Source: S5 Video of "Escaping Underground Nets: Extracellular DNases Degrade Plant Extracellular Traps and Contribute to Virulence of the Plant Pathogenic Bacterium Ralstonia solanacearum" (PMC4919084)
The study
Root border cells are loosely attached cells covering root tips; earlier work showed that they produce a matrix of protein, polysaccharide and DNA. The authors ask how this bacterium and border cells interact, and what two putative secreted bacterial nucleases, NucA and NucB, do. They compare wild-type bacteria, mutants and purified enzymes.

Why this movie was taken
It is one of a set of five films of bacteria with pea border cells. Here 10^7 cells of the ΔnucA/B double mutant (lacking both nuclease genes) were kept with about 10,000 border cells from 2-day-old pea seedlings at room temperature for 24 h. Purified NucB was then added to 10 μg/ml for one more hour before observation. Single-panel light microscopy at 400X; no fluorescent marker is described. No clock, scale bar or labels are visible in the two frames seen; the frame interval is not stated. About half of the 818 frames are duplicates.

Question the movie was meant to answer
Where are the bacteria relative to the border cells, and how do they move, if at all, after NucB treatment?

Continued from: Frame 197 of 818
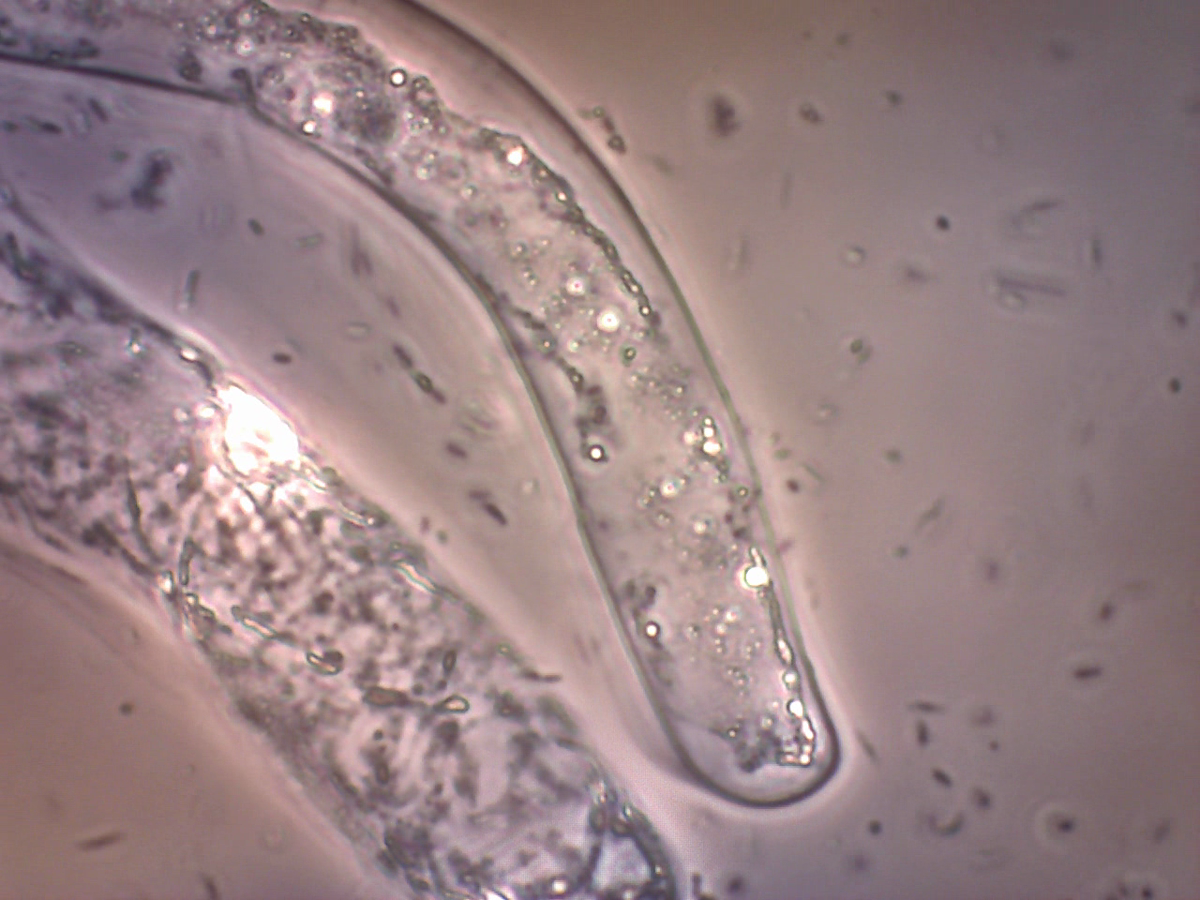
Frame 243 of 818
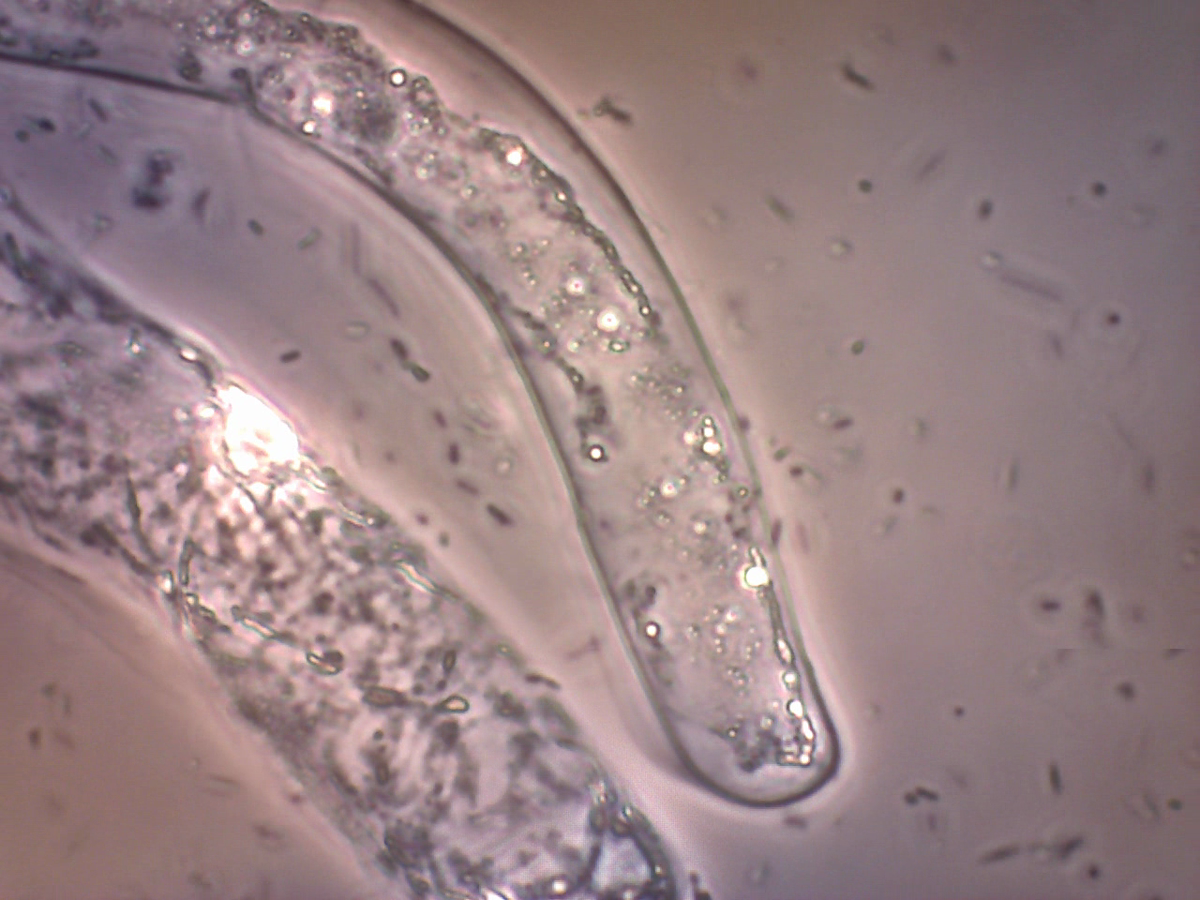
The bacteria near the border cell remain a mix of exchanging swimmers and a few loosely held cells. The group at the curved cell's outer wall stays beside it throughout, repeatedly changing outline and focus, after its visitor has gone. Farther along the wall, a small dark body and at times a thin rod also keep their places while others come and go. Rods briefly become more numerous there, then thin out again, so visits do not build a coat.

Such flexible holding fits remnants of matrix, bacterial exopolysaccharide or adhesion to glass.

The long rod or chain stays nearly level for most of the interval, wobbling on its spot with a rounded body at one end. In the gap, the short row loses its far member, by departure or defocus, and the large clump looks looser but stays. Neither pea cell visibly changes.

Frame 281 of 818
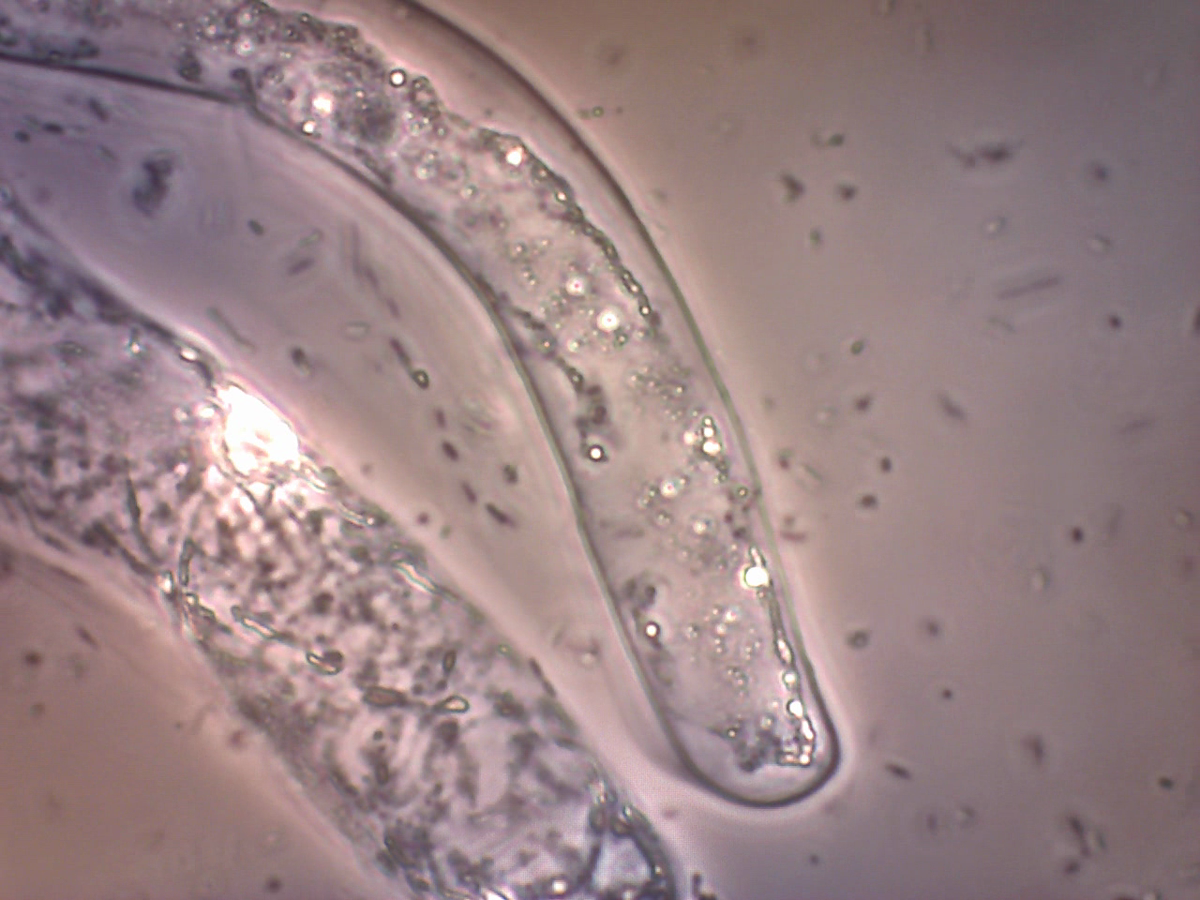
The nuclease mutants continue to swim past the border cell, and the group beside its outer wall has now largely gone, leaving only small, pale bodies. Its members may have swum off, drifted or left focus, but the hold there was evidently weak, as NucB-cut matrix or simple loose contact would allow. Farther along the wall a small dark body still keeps its place.

Beyond the curved cell's tip, rods turn over at each sampled moment, and a late burst brings several, some smeared, which then mostly disappear. A small round body among them only jitters, while another nearby creeps slowly. This contrast favours flagellar swimming over Brownian motion or shared flow.

The long rod or chain reverses its tilt while staying put. A pale round body now lies clear of it, so the "rounded end" was probably a separate particle, not the anchor. In the gap, the row and large clump persist. Neither pea cell changes.

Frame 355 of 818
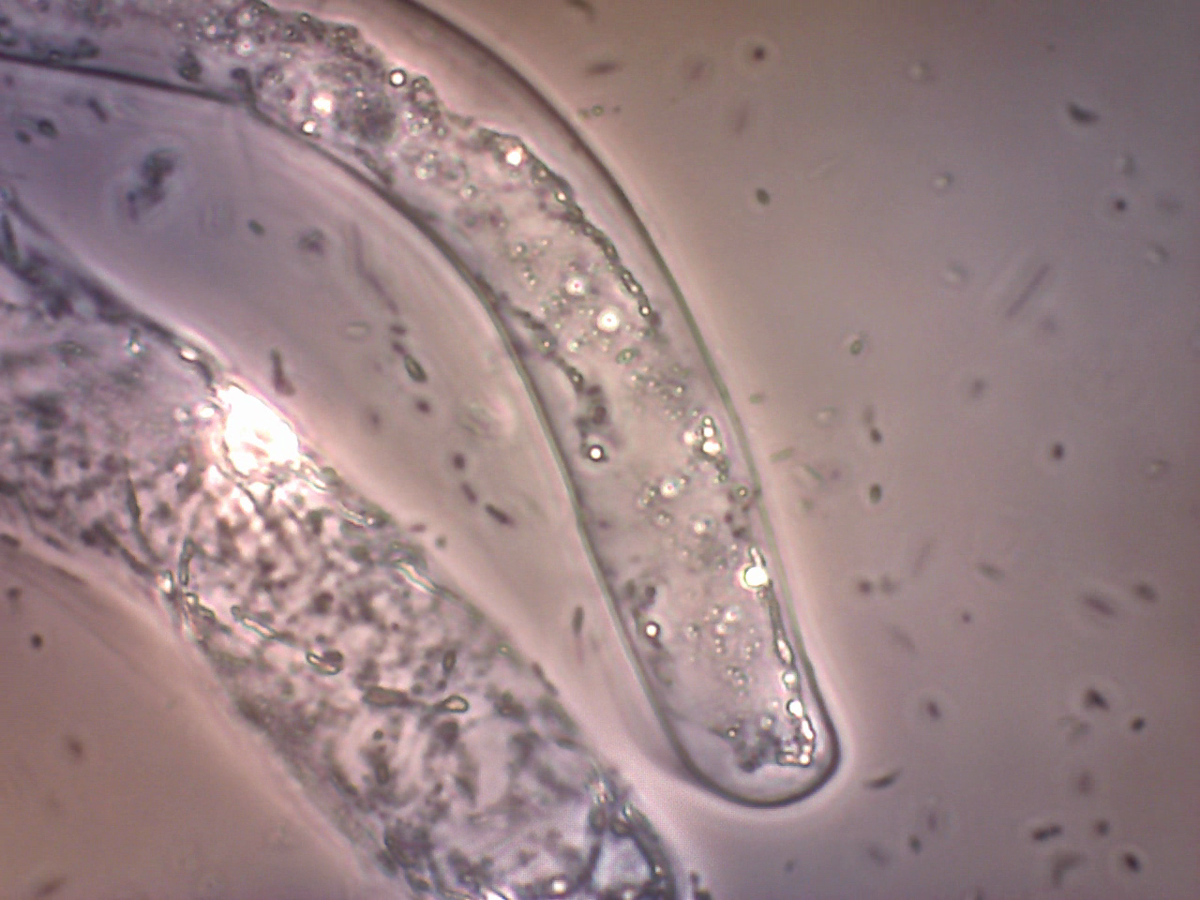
The nuclease mutants keep visiting the border cell, and a visit can last a while before it ends. Near the tip, a rod arrives as a blurred streak, meets the outer wall end-on, and backs off within a few frames. The same rod or another then lies close beside the wall for about ten frames, sliding slowly along it at a slant, before it goes. The lingering looks like slow gliding or drift near the wall, not fixed attachment, and arrivals appear to be matched by departures. Many other rods are probably swimming, because they are replaced wholesale while a small dark round body creeps slowly past them, gradually changing heading.

Farther along the curved cell, holding persists in a loose form. A pale rod by the wall keeps its place and tilt. Two darker bodies, about four rod lengths out in the medium, stay close together, one repeatedly reorienting as a weakly anchored rod would. The long rod or chain swings gradually from nearly level to fairly steep about the same spot.

A three-armed body appears once in the medium, perhaps joined or merely overlapping rods. In the gap, the large clump and part of the row hold while neighbours shift. Residual matrix, exopolysaccharide or glass could provide these local holds. Neither pea cell changes.

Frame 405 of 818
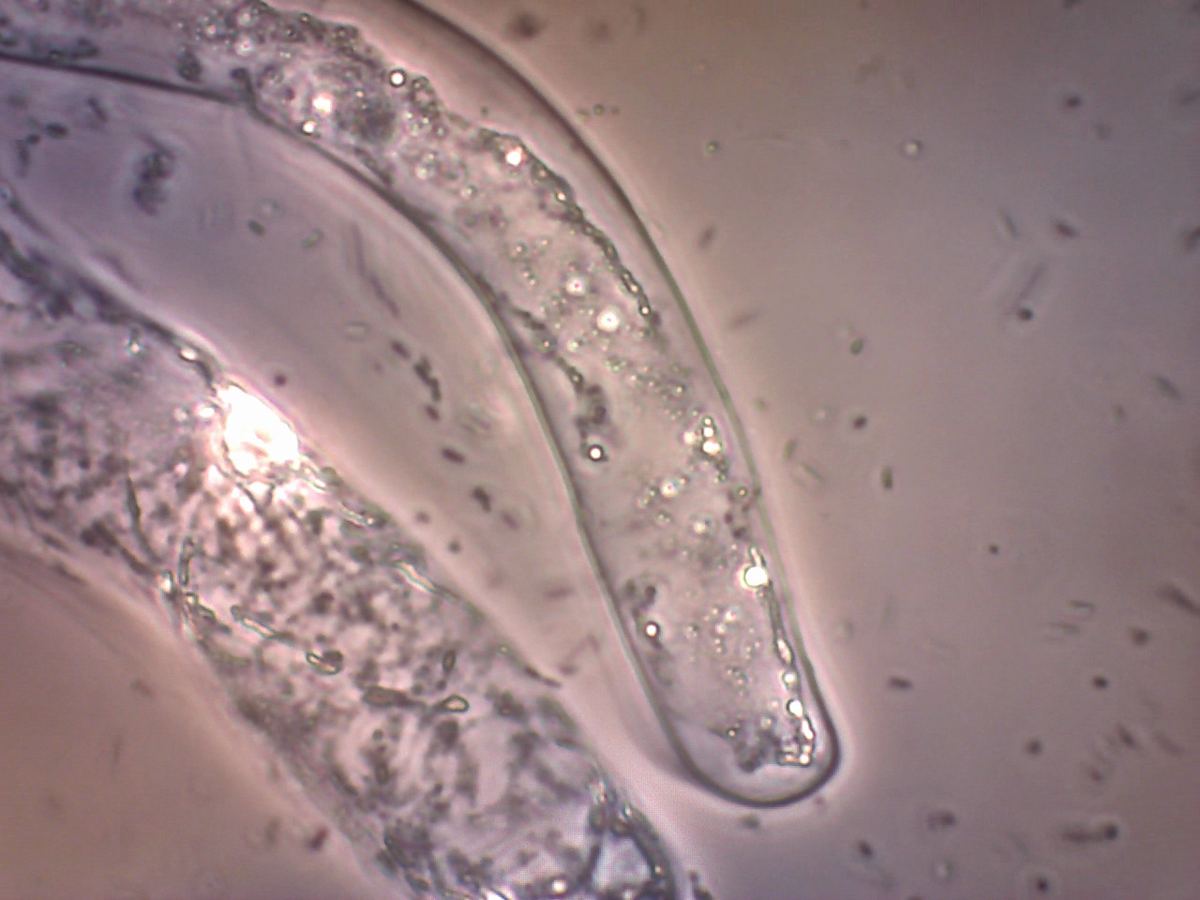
The nuclease mutants stay divided between free cells and a few loosely held ones, and one slowly drifting bacterium now comes to rest. Of the two darker bodies in the medium, three to four rod lengths from the outer wall, the oval one shifts about a body length and then stays in place, only jittering. The rod beside it keeps turning, from rod-like to nearly round as a bacterium does when seen end-on. Adhesion to the glass would explain a hold so far from the wall, though matrix strands reaching out from the pea cell could do the same. By the wall itself, the pale rod keeps its place and tilt.

Beyond the tip, rods appear and vanish between samples, whereas several small dark bodies creep in broadly the same direction, away from the tip along the curved cell. A weak local current probably carries them. The faster turnover of rods still points to swimming.

In the gap, a rod lies against the large clump once and then is gone, so contact did not capture it. The row there becomes a bent, beaded string, perhaps linked cells reorienting. The long rod or chain swings to a shallow tilt, then upright, on its spot. No coat forms, and neither pea cell changes.

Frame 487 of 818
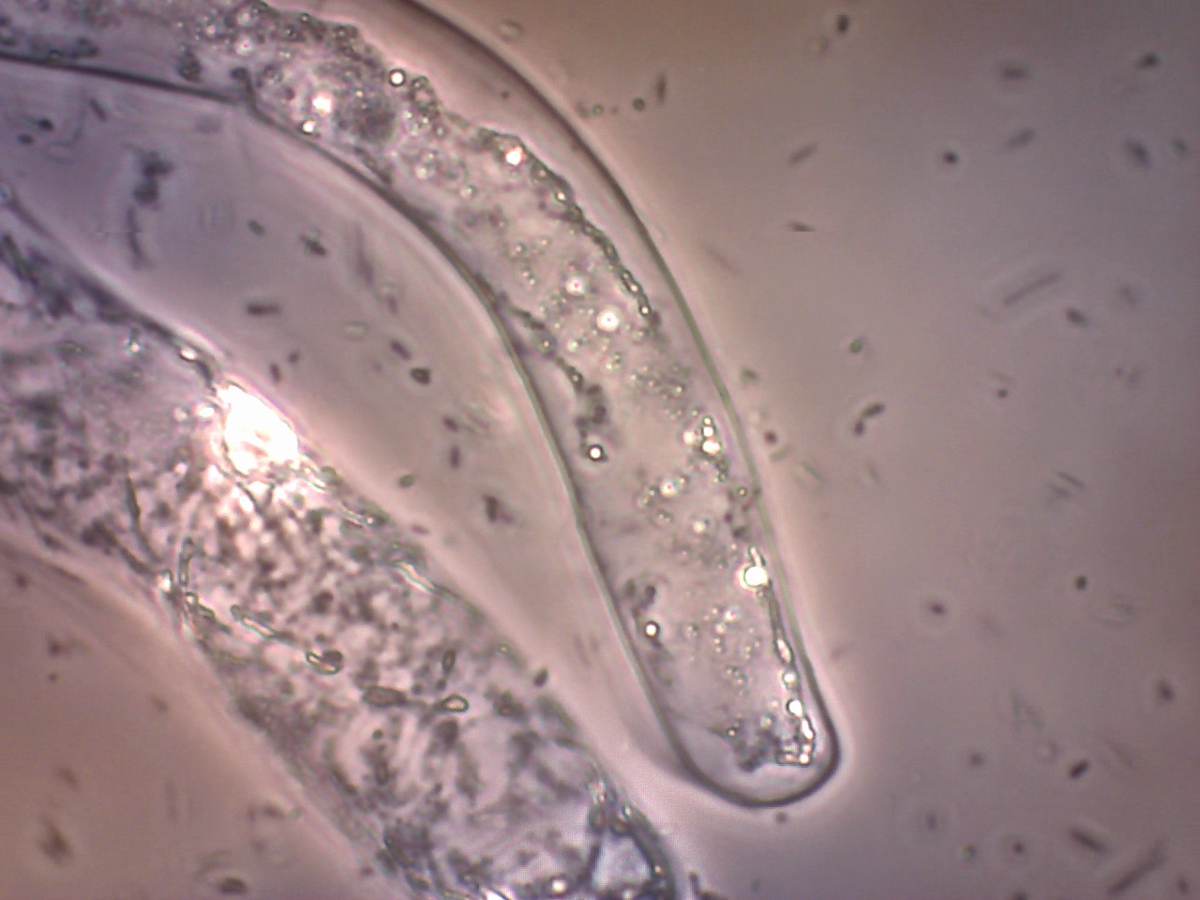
A held bacterium in the open medium now gains a companion, so holding is not confined to the pea cell surfaces. The oval cell three to four rod lengths from the curved cell's outer wall stays in place throughout. The rod that had been turning near it drifts along in the direction of the weak current, reaches it about midway through the interval, and then pivots against it end to end without leaving. Contact between two bacteria, whether by exopolysaccharide, pili or leftover DNA, can therefore hold a cell here, although both may simply be on the glass. At the wall, the pale rod remains.

The gap between the pea cells stays open to the mutants. Rods pass through its centre and most are replaced between samples, with no clear net rise in their number. Single rods also come close beside the large clump and are gone again; a thin, chain-like body lies just below it now.

The beaded string contracts to a compact body, extends into a straight row, then contracts again, as linked rods tipping on a flexible anchor would. Two pale rods nearby never move. The long rod or chain outside swings from steep to shallower. Free passage fits NucB-opened matrix, without proving it. Neither pea cell changes.

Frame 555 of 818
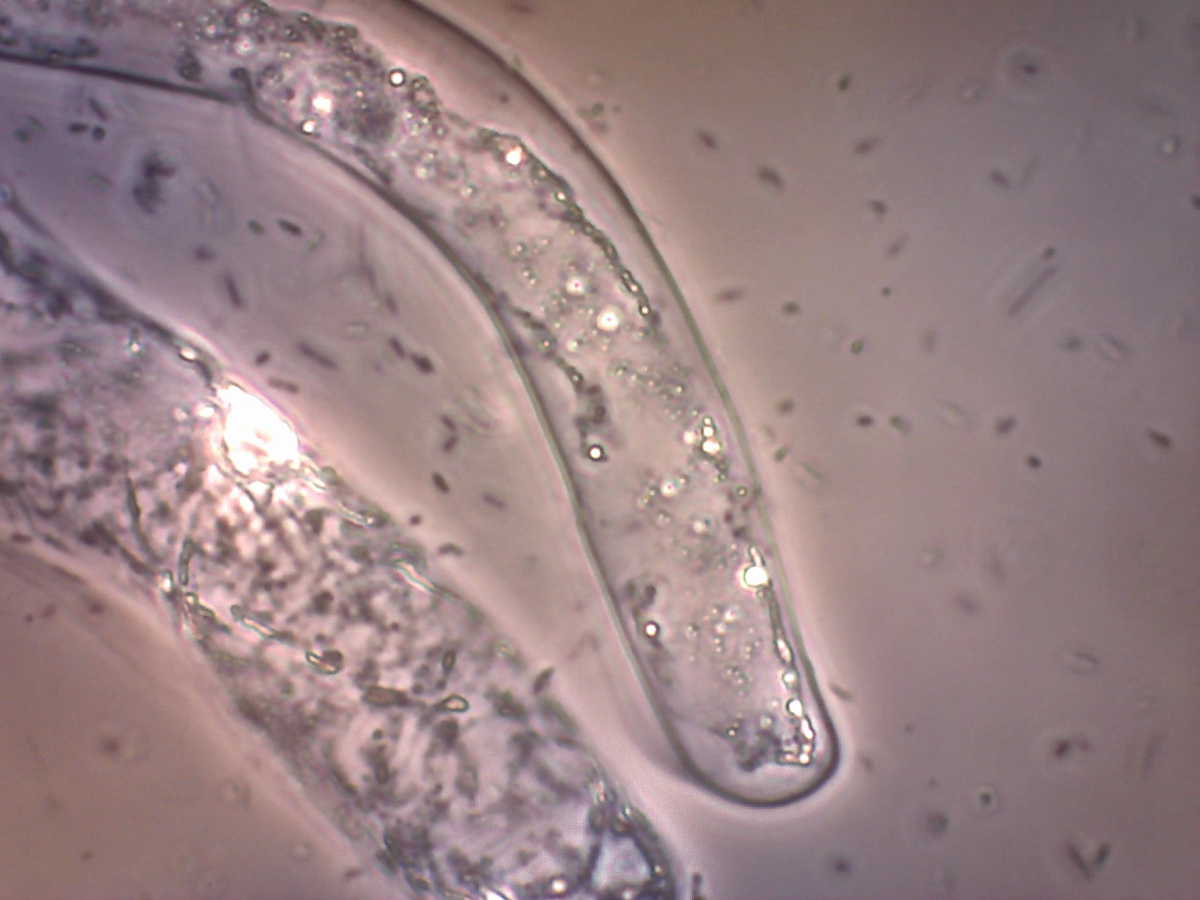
The gap between the pea cells still lets the nuclease mutants through, but it can also hold one for a while. A rod drifts in and settles beside a small body in mid-gap that pivots on its own spot, and a rod is still there at the end, lying level, tilting, and once looking nearly round as a rod does end-on. It appears tethered at one point, perhaps by residual matrix or adhesion to glass, although a succession of different rods cannot be excluded. Late in the interval the gap fills: the number of moving rods in its central part rises from about three to nearly six at a time.

The large clump does not retain its visitors. The chain-like body beneath it shortens, looks like a tilted rod, and is then gone; later several rods gather around the clump and most have left by the end. If exopolysaccharide or DNA binds the clump together, it does not readily trap passing cells.

Outside, the rod that joined the held oval cell keeps rotating around it in contact or close by. The beaded row and another pair farther along the gap keep reorienting in place, and the long rod or chain swings between level and about halfway to upright. No coat forms, and neither pea cell changes.

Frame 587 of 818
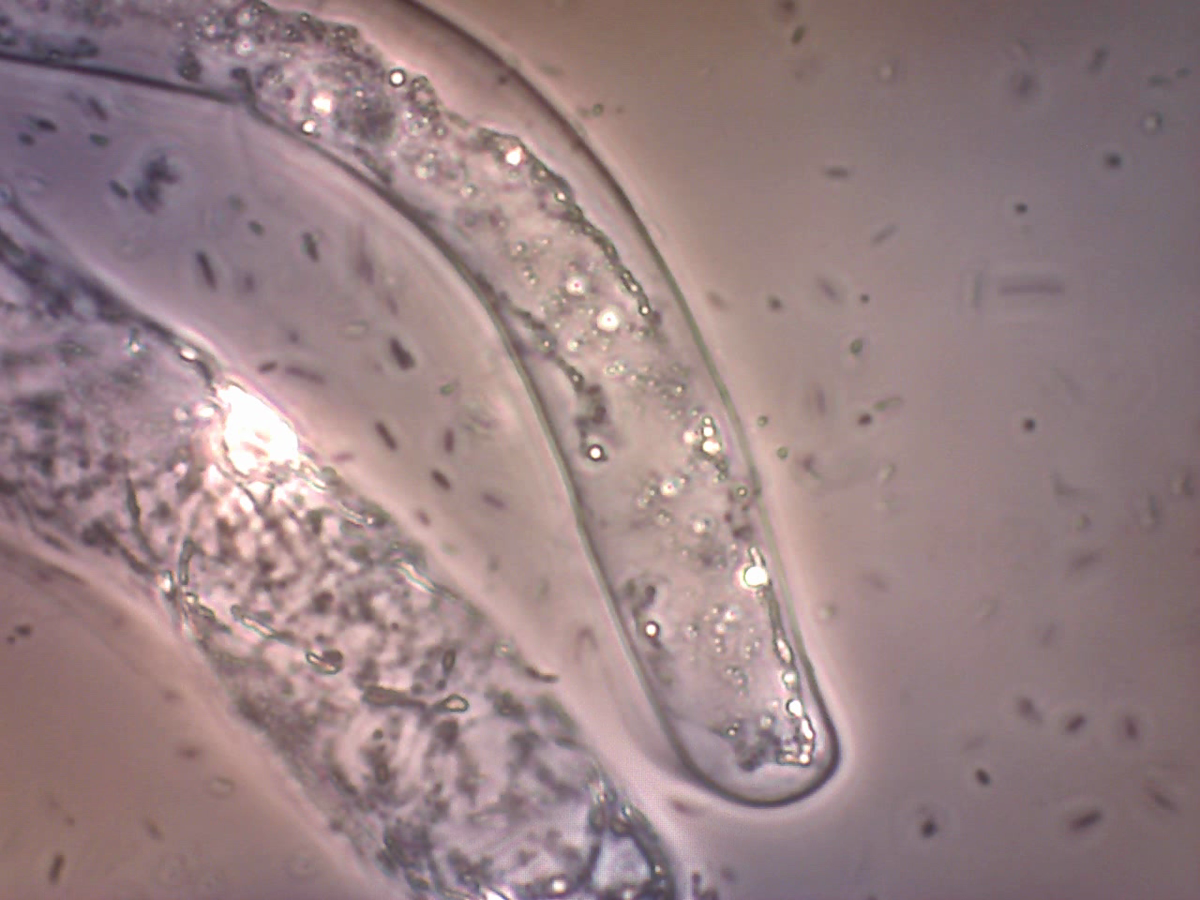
The gap between the pea cells is now well populated with the nuclease mutants, and most of them hold a place only briefly or loosely. The rod in mid-gap is crowded for a moment, in a three-armed overlap, and then left alone, while the small body beside it keeps pivoting on its spot. The beaded row becomes wavy, then briefly four-armed as if visitors joined or overlapped it, and ends compact. The pair farther along now shows a single rod, so its partner has left or turned out of view. A new rod arrives late nearby and remains to the end, too briefly to call attached.

At the mottled cell's margin, a dark, slightly curved body swings from standing out to lying along the edge. It has kept its base at that spot since the start of the film and lain along the edge before, so this is not a new capture. A tethered bacterium would do this, perhaps fixed near one end by residual matrix or its own adhesins, but so would a hinged flap of wall debris, and its continuity with the edge makes a flap at least as likely.

Outside, the oval cell stays in place with its companion rod close beside it, and the long rod or chain swings level. No coat forms.

